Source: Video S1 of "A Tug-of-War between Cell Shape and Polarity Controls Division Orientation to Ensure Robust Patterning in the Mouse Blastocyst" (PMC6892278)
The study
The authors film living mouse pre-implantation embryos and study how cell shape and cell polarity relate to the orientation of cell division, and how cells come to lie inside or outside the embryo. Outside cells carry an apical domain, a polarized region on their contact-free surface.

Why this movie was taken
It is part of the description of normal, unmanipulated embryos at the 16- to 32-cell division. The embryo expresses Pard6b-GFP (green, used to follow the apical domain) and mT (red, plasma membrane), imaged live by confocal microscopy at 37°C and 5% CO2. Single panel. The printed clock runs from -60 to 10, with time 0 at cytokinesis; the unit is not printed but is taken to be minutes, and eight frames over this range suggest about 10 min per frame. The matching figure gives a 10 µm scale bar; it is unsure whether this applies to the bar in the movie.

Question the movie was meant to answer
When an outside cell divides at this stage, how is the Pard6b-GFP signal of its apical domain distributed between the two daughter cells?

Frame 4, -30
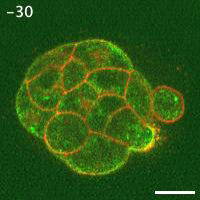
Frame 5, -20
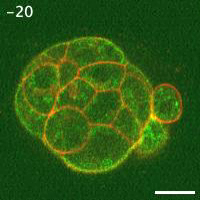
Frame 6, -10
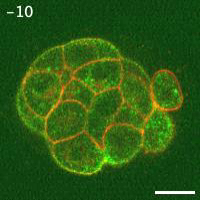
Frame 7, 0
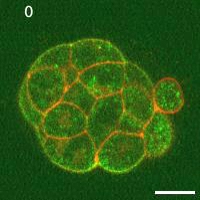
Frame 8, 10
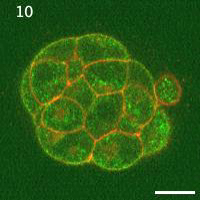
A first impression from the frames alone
Pard6b-GFP concentrates briefly at the apical furrow, then fades as the sister contact matures. Seen: at -10 Pard6b-GFP is brightest at the furrow and outshines mT there. At 0 it is dimmer and flanks the new junction, and by 10 it is weaker still while the contact stays mT-rich. Known: a contractile ring can draw in and fold nearby cortex, and Pard6/aPKC interacts with Cdc42, which is active in the cytokinetic cortex of some systems. Inference: because Pard6b exceeds mT, folded membrane alone is a less complete explanation. Cortical flow that concentrates the Par complex, or active recruitment, could mark the edge where each daughter's apical domain will stop. This could be a mechanism for sharing the domain rather than a by-product.

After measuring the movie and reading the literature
Polarity protein briefly crowds one dividing cell's furrow
In one outside cell of an early mouse embryo, the polarity protein Pard6b became about twice as bright around the furrow for one or two ten-minute frames as the cell pinched in two, more than the membrane marker did, but much of it lay as a cloud beneath the surface and its cause is untested.

What is missing comes first: no cytosolic control, no z-stack, no fast imaging and no division of a cell lacking an apical domain could be examined, so neither the cause nor any role in sharing the domain is tested. The evidence is one cell for the whole sequence.

In that outside cell of a 16-cell mouse embryo, the observation holds. Ten minutes before the stated cytokinesis, green summed around the furrow is nearly twice that at the same stretch of cortex one frame earlier (15.6k versus 8.3k), then 12.0k and 6.3k. The membrane marker peaks later, at 0. On membrane pixels Pard6b/mT goes from 0.89 in parent cortex to 1.56 at the furrow and to about 0.5 on the mature contact. Green is clipped at the peak and the channels are registered within 0.25 px.

Folded membrane alone is therefore a poor account, as the reader argued, but not excluded. mT rises at the furrow tip, the right daughter's free cortex has a similar ratio of 1.44, and a neighbour with a crumpled cap at -30 shows no raised ratio, 0.64 against 0.77. Enrichment beyond mT thus stands at 2 of 3 candidate events.

The step to recruitment that marks the edge of each apical domain is not supported. Much of the brightest green lies beneath the membrane. In Video S3, one isolated cell, cytoplasm facing the sister is equally bright in both daughters (140 and 143), although one has no visible cap. Against over-reading this: the two facing rims are one shared contact, the brightest green is no brighter than before division, and the rim is still bright at 0, where the movie ends, so the fading is not repeated.

My best account is that Pard6b-bearing cortical and subcortical material gathers at the midzone and disperses as the contact matures. This is inference; cortical flow and membrane overlap remain open.

The paper reports a neighbouring fact. Its Methods say Ezrin-GFP accumulates at the cleavage furrow and so was measured an hour later; Pard6b was measured ten minutes after division, without that warning. In this one cell the furrow signal has largely faded by then. Figures 1A and 4A show residual green at the junction without comment.

aPKC spreads to the furrow and dissipates in fly neuroblasts, and vesicles carrying aPKC are tethered at the cleavage site in MDCK cysts. What is left as new is narrow: Pard6b doing this in a mouse outside cell. I found no print report in a limited search. Fast z-stacks with a cytosolic reporter, including inside-cell divisions, would decide.

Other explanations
(a) Folded or doubled apical cortex and out-of-plane membrane alone, about 20%. For: mT rises at the tip; the neighbour's crumpled cap at -30 brightens in both channels without a higher ratio; the right daughter's own cortex has a similar G/R of 1.44. Against: furrow ratio is 1.75 times the parent cortex, and green rather than red is clipped. (b) Actomyosin cortical flow pulling apical Par complex into the furrow, about 18%. For: green leads mT and flanking cortex is green-rich; aPKC patches move to the furrow in fly neuroblasts. Against: no flow is visible at 10-min steps, and much signal is cytoplasmic. May coexist with the best account. (c) Active recruitment marking each daughter's domain edge, about 4%. Against: S3 crowding occurs in a daughter with no visible cap and the main-cell signal fades. (d) Display, clipping or compression artefact, about 3%: these distort ratios but would not double a green sum over a 9-px radius; Figure 1A independently shows residual green beside the junction at 0.

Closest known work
Nearest: PMC6892278 (source; passages and figures opened) states that Ezrin-GFP, another apical marker, accumulates at the furrow in this system; it does not state it for Pard6b. PMC6524966 (passages opened): in Drosophila neuroblasts the apical aPKC cap breaks up at anaphase, patches spread to the cleavage furrow and then dissipate; same complex and order, different organism, with fast 3D imaging. PMC4822036 (passages opened): in MDCK cysts Rab35 tethers vesicles carrying aPKC, Cdc42 and Crumbs3 at the cleavage site; there an apical membrane forms, here the signal fades. PMC5300053 (keyword passages only): Ezrin inheritance measured an hour after cytokinesis; no Pard6b furrow statement found. PMC4359025: abstract only. Left as new: only that Pard6b, in one mouse outside cell, does this ahead of the mT rise and is down within 20 min. No such report found in titles and abstracts searched, a limited search.

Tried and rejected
Outer-contour profile: smooths over the cleft and misses the pit. Vertical-column ratios: mix cytoplasm and membrane. Neighbour at -30: bright in both channels, ratio not raised; kept as a count against. Inside-cell division as a no-domain control: none could be followed in the plane. Ezrin/mT at furrow versus elsewhere: S4 compressed 0.98 versus 0.92, S5 1.03 versus 1.01; little difference, but heavily clipped and not background-subtracted, so undecided. A check crashed before the S3 part; redone in a check.

